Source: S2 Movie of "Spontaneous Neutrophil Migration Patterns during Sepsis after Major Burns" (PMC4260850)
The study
The authors isolate neutrophils from the blood of adults with major burns (at least 20% of body surface) and of healthy volunteers, load them into microfluidic devices, and measure their migration with no chemoattractant or in gradients of fMLP or LTB4.

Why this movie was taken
It shows neutrophils from a burn patient in an fMLP gradient (label in the frames; device primed with 100 nM fMLP and fibronectin). The patient's sepsis status is not given. Single greyscale view, no fluorescent marker described. Cells enter from a central loading channel (the gradient's sink) into side channels 6 µm wide and 3 µm high, whose closed far ends are the fMLP source. Some channels are straight; others contain posts, a centred rectangle or an off-centred rectangle, where cells must choose a path. One frame every 2 min, 0 to 120 min on the printed clock. Scale bar 20 µm.

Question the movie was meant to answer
How do neutrophils from a burn patient move along the channels, and what do they do at the posts and bifurcations?

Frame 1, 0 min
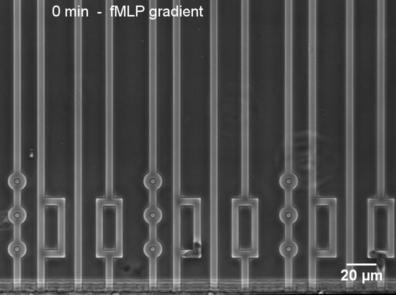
Human neutrophils find infection by sensing formyl peptides such as fMLP, which bacteria and damaged mitochondria release. The peptide binds FPR1, a Gi-coupled receptor. In healthy neutrophils, signalling through PI3K and Rac drives actin growth at the front, while RhoA and myosin II contract the rear. In a 6 × 3 µm channel a neutrophil, normally about 8-10 µm across when round, must deform to fill the passage, so its front can extend only forward or back. Here fMLP should rise from the loading channel along the lower edge toward the closed far ends. The straight channels test speed and persistence; the posts and rectangles test whether a cell can commit to one front when its path splits. Burn injury may disturb this machinery, and that is what the movie probes.

At time zero migration has barely begun: nearly all side channels are empty. Two textured, phase-dark bodies are probably early neutrophils. One is bent around the lower corner of an off-centred rectangle, in the detour rather than the direct path; the other lies where the last centred rectangle meets its entry channel, apparently reaching into the split. A single frame cannot show whether either is moving, or rule out trapped debris.

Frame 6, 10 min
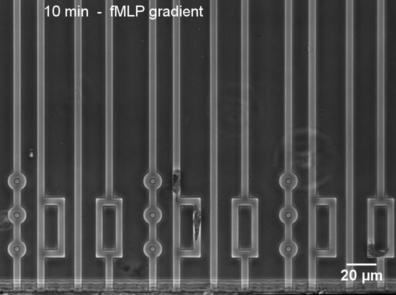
Both early bodies were living neutrophils: they migrate and re-choose their paths. The cell in the detour is gone from it by 2 min and a neutrophil is in the direct arm, so it probably backed out and re-polarized, although a swap of cells between frames is possible. It then climbs steadily past the rectangle, its front advancing about 38 µm in 8 min, roughly 5 µm/min and quickening, consistent with one stable actin-rich front and a contractile rear.

A second neutrophil enters behind it by 4 min, bends into the detour by 6 min and is still in its long arm at 10 min, trailing a tapered tail. The first cell plugging the direct arm may have blunted the fMLP cue or raised fluid resistance there; that is a guess.

At the centred rectangle, the third neutrophil climbs one arm by 4 min, then retreats and reaches into the opposite corner. Its two arms are equivalent, so this U-turn suggests unstable polarity rather than a better route.

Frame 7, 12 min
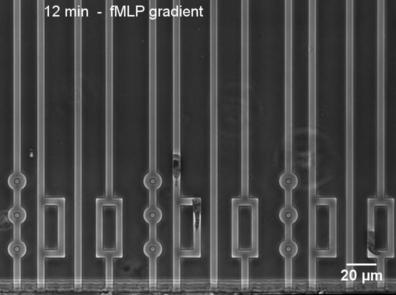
All three neutrophils move toward the fMLP source in these 2 min, but at different paces. The lead cell climbs the straight channel past its rectangle, its front gaining about 11 µm (roughly 5.5 µm/min) while its body's rear gains nearly as much. That matched advance suggests actin-driven extension at the front stays coupled to myosin contraction at the back.

The neutrophil in the detour reaches the upper corner at about half that speed, its tail drawing in slightly more than its front advances. The side wall now blocks straight extension, so it must steer its front through a right angle; it has not visibly turned yet. It keeps to the long route although the lead cell has cleared the direct arm, which fits persistence of an established front.

At the centred rectangle, the third neutrophil extends about 9 µm up the arm it turned toward after its retreat, withdrawing its body from the crossing behind. It has apparently re-established one dominant front, perhaps only temporarily.

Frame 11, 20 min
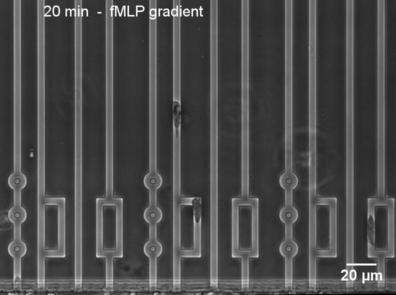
The lead neutrophil holds one front and keeps climbing toward the fMLP source, gaining about 35 µm in 8 min (roughly 4.5 µm/min, a little slower than before). It stays compact with a short trailing tail, so its rear keeps pace with its front and it never reverses.

The detour neutrophil does not complete its right-angle turn. It leans slightly into the short arm at 14 min and fills the corner again by 16; by 18 min it pushes a tapered protrusion several micrometres toward the main channel while its body stays behind, and by 20 min this has withdrawn. Probably the new actin front lost out to contraction before the body could follow. Weak guidance along this cross-arm could contribute, since its two ends may differ little in fMLP.

The neutrophil at the centred rectangle nearly gets through: by 16 min it has climbed its whole arm and bends a thin tip around the upper corner toward the exit. It then loses this front and slips back about 8 µm by 20 min, tapering at both ends, consistent with polarity weakening again just where its path turns.

At 20 min another cell probably begins entering the first post channel.

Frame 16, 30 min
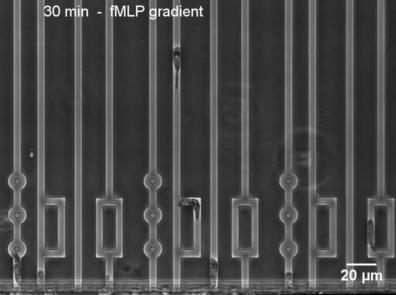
More neutrophils are now squeezing in from the loading channel. The first post-channel cell, now confirmed, creeps about 16 µm to the lowest post without yet passing it. A neutrophil enters the middle straight channel by 22 min, then nearly stalls after about 24 min, although its path does not split. By 30 min three more fronts show in other entries. Slow build-up of receptor signalling could explain this staggered start, or LTB4 relayed between neutrophils, known from other work; neither is tested here.

The detour neutrophil now succeeds in its turn. After hesitating at the corner, it re-extends by 28 min, and by 30 min its front nearly reaches the straight channel, with its rear still in the long arm.

The lead cell keeps its direction at about 3.5 µm/min, but stretches from about 20 to 29 µm behind a thin tail, probably because rear contraction or detachment lags. The cell in the centred rectangle still makes no headway, slipping back about 3 µm.

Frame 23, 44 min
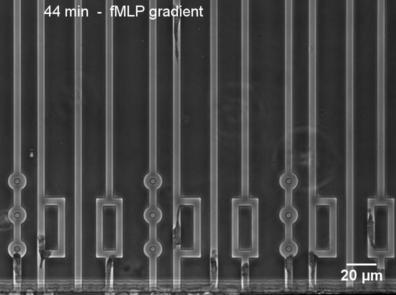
The detour neutrophil now makes a directional error. At 32 min its front reaches the straight channel and bulges a few micrometres toward the presumed fMLP source, but by 34 min it has turned down the direct arm. It runs about 15 µm the wrong way between 36 and 40 min, then stalls above the lower junction, its tail still stretched back to the upper junction. It can move, so the fault is probably in steering or rear release. The lead cell ahead might also have altered the cue: in channels this size a neutrophil can trap attractant beyond itself (PMC2912851). Burn injury cannot be singled out here.

The lead cell's front leaves view by 42 min, while its tail tip gains only about 5 µm after 36 min and has slipped back by 44, supporting poor rear detachment.

At the first post, a neutrophil tests its choices without committing: it reaches around one side by 34 min, the other by 36, both at 38, and farther around the first by 42, then withdraws by 44. In the first off-centred rectangle, a newcomer enters the direct arm by 42 min, then pushes a second protrusion into the detour by 44, so two fronts probably compete. No other entrant has passed its first obstacle. The cell in the last rectangle re-extends about 8 µm, mostly as a thin tip, with little rear movement.

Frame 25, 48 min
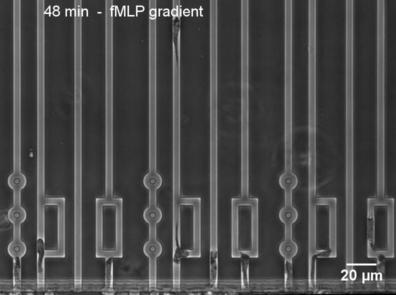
Several neutrophils lose or swap their dominant front here, so polarity looks unstable. The lead cell, whose front had left view, slides back into view by 46 min and bunches up ahead of its nearly stationary tail. Its front probably lost grip, and contraction then pulled the body toward a rear that never detached. This is its first clear reversal, and in a channel with no fork, but it is brief: by 48 min the bulk has pushed forward again by several micrometres.

The wrong-way neutrophil reaches the lower junction by 46 min, then pushes a front into the detour's lower arm, as if to begin a second loop around the rectangle. Its tail shortens behind it, so the rear does release, slowly.

At the last off-centred rectangle, a neutrophil that had stopped at the fork sends a front up the direct arm by 46 min, but by 48 min it has withdrawn this and extended roughly 10 µm into the detour. In the first rectangle, the cell with two fronts drops its detour protrusion yet gains no ground. Another cell reaches a centred split, but those at the posts still do not pass. Local fMLP changes could contribute.

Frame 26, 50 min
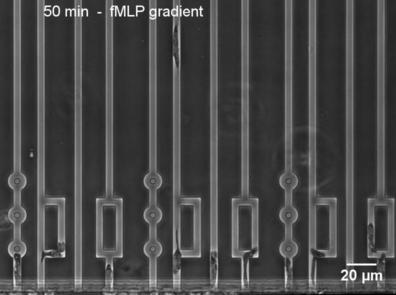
Fronts keep switching, and now mostly away from the presumed fMLP source. The wrong-way neutrophil drops its detour protrusion and pushes its body into the entry channel toward the loading channel, a thin tail still trailing up the direct arm, so its move into a second loop was only a brief probe. The lead cell's upper end retracts about 5 µm and its bulk shifts toward the former rear, which itself edges backward, so it may be re-polarizing rather than just recoiling.

In the first off-centred rectangle, the neutrophil abandons the direct arm and rounds the detour's lower corner, extending roughly 20 µm within 2 min. Its motor is therefore capable of speed, and the weakness is probably in holding a direction. At the last off-centred rectangle, the detour protrusion shortens by several micrometres. One cell backs away from a centred split while another commits a front to one corner. A fading or locally altered gradient could also produce such reversals.

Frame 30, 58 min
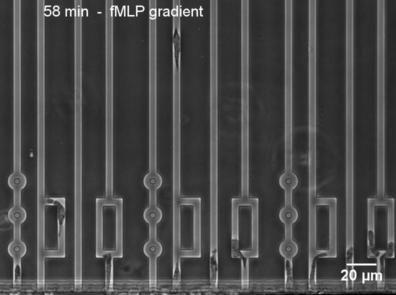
Holding a direction, rather than the ability to move, still separates these neutrophils. The cell in the first off-centred rectangle keeps one front, climbs the detour's long arm and rounds its upper corner, covering roughly 40 µm in 8 min (about 5 µm/min). Its tail releases from the lower corner by 56 min, and its front makes the upper turn within 2 min, where the earlier detour cell hesitated for about 16 min. A tight turn is therefore not a fixed barrier.

At the middle centred rectangle, a neutrophil's front changes sides every 2 min, swapping corners at 52 min, back into the first arm at 54 and into the opposite arm at 56, where it stays, as expected if competing fronts are nearly balanced. At the last one, a second neutrophil, until now separate in the entry channel, reaches into the arm that the first has left open. In other work, a neutrophil in one branch biases its follower to the other by raising hydraulic resistance and disturbing the gradient (PMC7220926).

The wrong-way cell retreats almost to the loading channel. The lead cell slips back about 5 µm, then recovers most of it, so its earlier retreat looks more like stalling than stable re-polarization. The first post cell also backs away.

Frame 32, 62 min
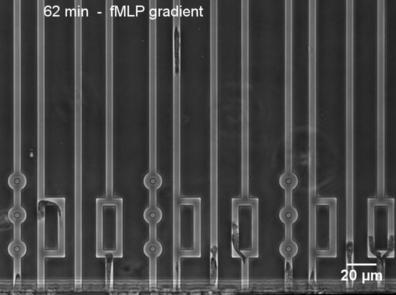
The second neutrophil to complete a detour now makes the same mistake as the first. In the first off-centred rectangle, its front pauses in the cross-arm at 60 min, then enters the direct arm and turns back toward the loading channel by 62 min, reaching roughly 10 µm down with its tail still around the corner. No cell is visible in the channel ahead, which weakens my idea that the lead cell caused the first error by taking up or blocking fMLP. Poor steering, or a weak gradient around the loop, now fits better.

At the middle centred rectangle, one front takes the lead: the neutrophil falters at the corner, then climbs about 14 µm in 2 min, its rear drawn up to just below the fork. At the last, two cells share the fork: the first neutrophil's front shrinks by a few micrometres and its rear reaches down toward the entry channel, as the newcomer's front grows in the opposite arm. The newcomer, not a second front of the same cell, thus takes over the advance.

At the last off-centred rectangle, the detour protrusion is gone by 60 min and the cell retreats. The lead cell lengthens to about 32 µm, mostly backward, so its polarity remains unsettled.

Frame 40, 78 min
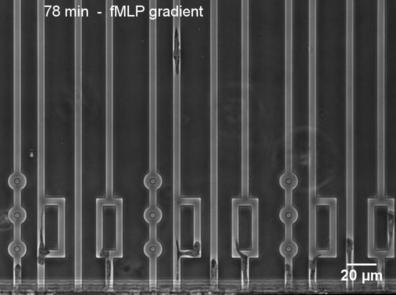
Two-front competition now decides the wrong way again. In the first off-centred rectangle, the neutrophil pushes one front several micrometres toward the presumed fMLP source at 64 min while another points down the direct arm. By 66 min the upper front is gone, and the body moves down. It probes the detour's lower arm almost to the outer corner by 76 min, then withdraws most of this and pushes into the entry channel by 78 min, its tail still thin and stretched. Contraction pulling on two linked fronts probably lets one win without following the gradient.

At the middle centred rectangle, the neutrophil climbs until 68 min and then reverses, its body returning to the entry channel. At the last one, the two cells part: the first, present since the start, pours back into the entry channel by about 66 min and is gone from the fork by 70-72, while the other climbs about 15 µm in its arm.

In the second off-centred rectangle, a neutrophil, perhaps the earlier wrong-way cell, re-enters the detour and rounds its lower corner. In the last straight channel, a front drops about 10 µm at 74 min and is back by 76, so reversal does not need a fork. The lead cell shifts back and forth without net gain.

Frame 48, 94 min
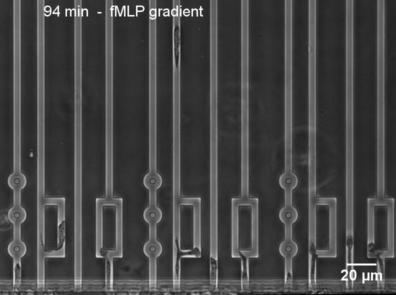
These neutrophils still pick a front quickly but do not keep it. The cell in the first off-centred rectangle, which had pushed into the entry channel, reverses again. By 84 min its body has rounded the detour's lower corner, and it has begun a second loop. It then slows, creeping about 10 µm up the long arm by 92 min and slipping back slightly by 94, its tail still strung along the lower arm.

At the last centred rectangle, the remaining neutrophil backs down its arm, crosses below the block at 80 min and is in the opposite arm by 82. There its front rises and falls: it climbs about 8 µm by 86, loses this by 90, regains it by 92 and loses it again by 94. Contraction through a rear still anchored at the fork probably pulls the weak front back each time.

In the second off-centred rectangle, the front likewise extends up the long arm and retreats to the lower corner more than once. In the last straight channel, a front drops about 11 µm at 90 min and recovers by 92, so such oscillation needs no choice of path. The lead cell's rear edges up a few micrometres, and no cell passes a post.

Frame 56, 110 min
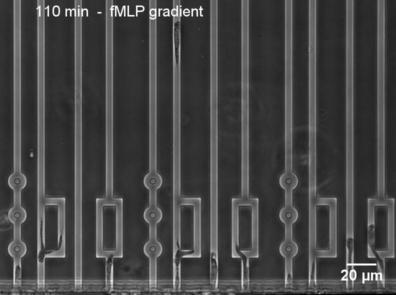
Contraction probably overrides a weak front again in the first off-centred rectangle. The neutrophil there advances only slightly until 98 min and thins at 100; then its leading end collapses and its bulk is back at the lower junction by 102 min, ending its second loop. By 110 min it is strung out, one thin process left in the long arm and another reaching roughly 20 µm up the direct arm. Its old front probably stayed attached as a tail while a new one formed, so rear release and steering both seem weak.

At the last centred rectangle, the neutrophil swaps arms by 96 min and returns by 100 min, then climbs to about 12 µm above its 94 min position, wavering, its rear still in the entry channel. Its whole body moves each time and no second cell is visible there, so these swaps are one cell changing its dominant front.

In the second off-centred rectangle the detour protrusion shortens and regrows; at the last, the cell backs out of the fork. The first post's cell reaches partly around its post at 98 min but has fallen back by 100, and no cell passes a post. The lead cell makes almost no net progress. Late fading of the gradient remains an alternative.

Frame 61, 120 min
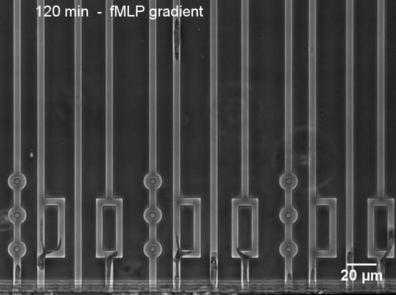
Front swapping continues to the end without producing progress. At the last centred rectangle, the neutrophil collapses to the lower corner by 112 min, enters the opposite arm by 114 and reaches roughly 15 µm up it by 116, then stalls with its rear still drawn out into the entry channel. It can rebuild a front within minutes, so actin assembly seems less limiting than stable polarity.

In the first off-centred rectangle, the cell's bulk shifts to the detour's lower corner by 112 min, is back at the junction by 114 and then sinks into the entry channel. The thin process in the direct arm does not collapse during these shifts: it stays roughly 20 µm long, fading somewhat, to the end, as a shorter one does in the detour. Both are probably still attached, so the body moves back and forth between tethers it does not release.

In the last straight channel, a neutrophil retreats about 10 µm after 116 min, again without a fork. The lead cell edges up only a few micrometres, and no cell passes a post. Faulty polarity and a fading gradient both remain possible; without healthy cells here, burn injury cannot be singled out.

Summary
Neutrophils sense fMLP through FPR1. A healthy cell in such a channel is expected to keep one actin-rich front toward the source and a contracting, releasing rear. These patient cells built fronts readily but rarely kept them. Early on, one neutrophil probably backed out of a detour (0-2 min), then climbed past its rectangle at about 5 µm/min, slowing by 30 min. Its front left view by 42 min; it slid back by 46 min and made almost no further net progress. More cells entered from about 20 min, and most stalled or oscillated near their first obstacle. Two neutrophils completed detours, then turned back toward the loading channel (34 and 62 min). From 60 to 120 min, fronts formed, competed and collapsed within minutes, while thin tails lingered in abandoned arms. By 120 min several cells had their bulk back in the entry channel, with processes still reaching into the arms. The motor seems able to work; stable polarity, and probably rear release, seem weak.

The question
The movie answers this partly. These neutrophils enter, move at up to about 5 µm/min over several minutes, then hesitate, reverse and oscillate. In a similar fMLP device, healthy cells averaged 18 µm/min and burn patients' cells 9 (PMC2912851). At rectangles they probe both arms, swap arms or circle back; only the lead cell went past one toward the source, by 10 min. At the last centred rectangle two cells met: the first retreated (62-70 min) as the second advanced. At the lowest post, one cell reached around both sides in turn (34-42 min) but withdrew, and none passed. In the study's healthy-volunteer movie, cells also hesitate at posts but then pass all three. Reversals also occur in straight channels, so forks alone are not the cause. The cause stays unanswered: one patient, and no readout of the gradient. The study's no-chemoattractant movie shows patients' cells during sepsis entering channels anyway, so this motion need not all be guided by fMLP.

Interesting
1. Both neutrophils that completed a detour turned away from the source. The closed channel ahead may resist fluid displacement, while the loop lets fluid circulate; neutrophils favour low hydraulic resistance in other work (PMC10150694). Low confidence: two cells, and the lead cell and healthy cells in the companion movie do climb closed channels. Test: patient and healthy cells in open-ended and closed channels, with a fluorescent tracer for the gradient.

2. Thin tails outlast the fronts they once followed, notably at 78 and 120 min. Excess integrin adhesion or weak RhoA-myosin activity at the rear could tether cells and let old and new fronts compete. Confident of the tails, moderately of slow release, unsure of the molecules. Test: myosin and integrin imaging, integrin blocking, less fibronectin.

3. The lead cell stalls after 44 min without a fork. FPR1 desensitization or a fading gradient could explain this. Low confidence: in the healthy movie one cell also shuttles in a straight channel after about 84 min, so a late stall is not special to patients, yet a fresh cell still climbs at roughly 25 µm/min near 116 min. Test: renew the gradient late, add fresh cells late, and measure surface FPR1.

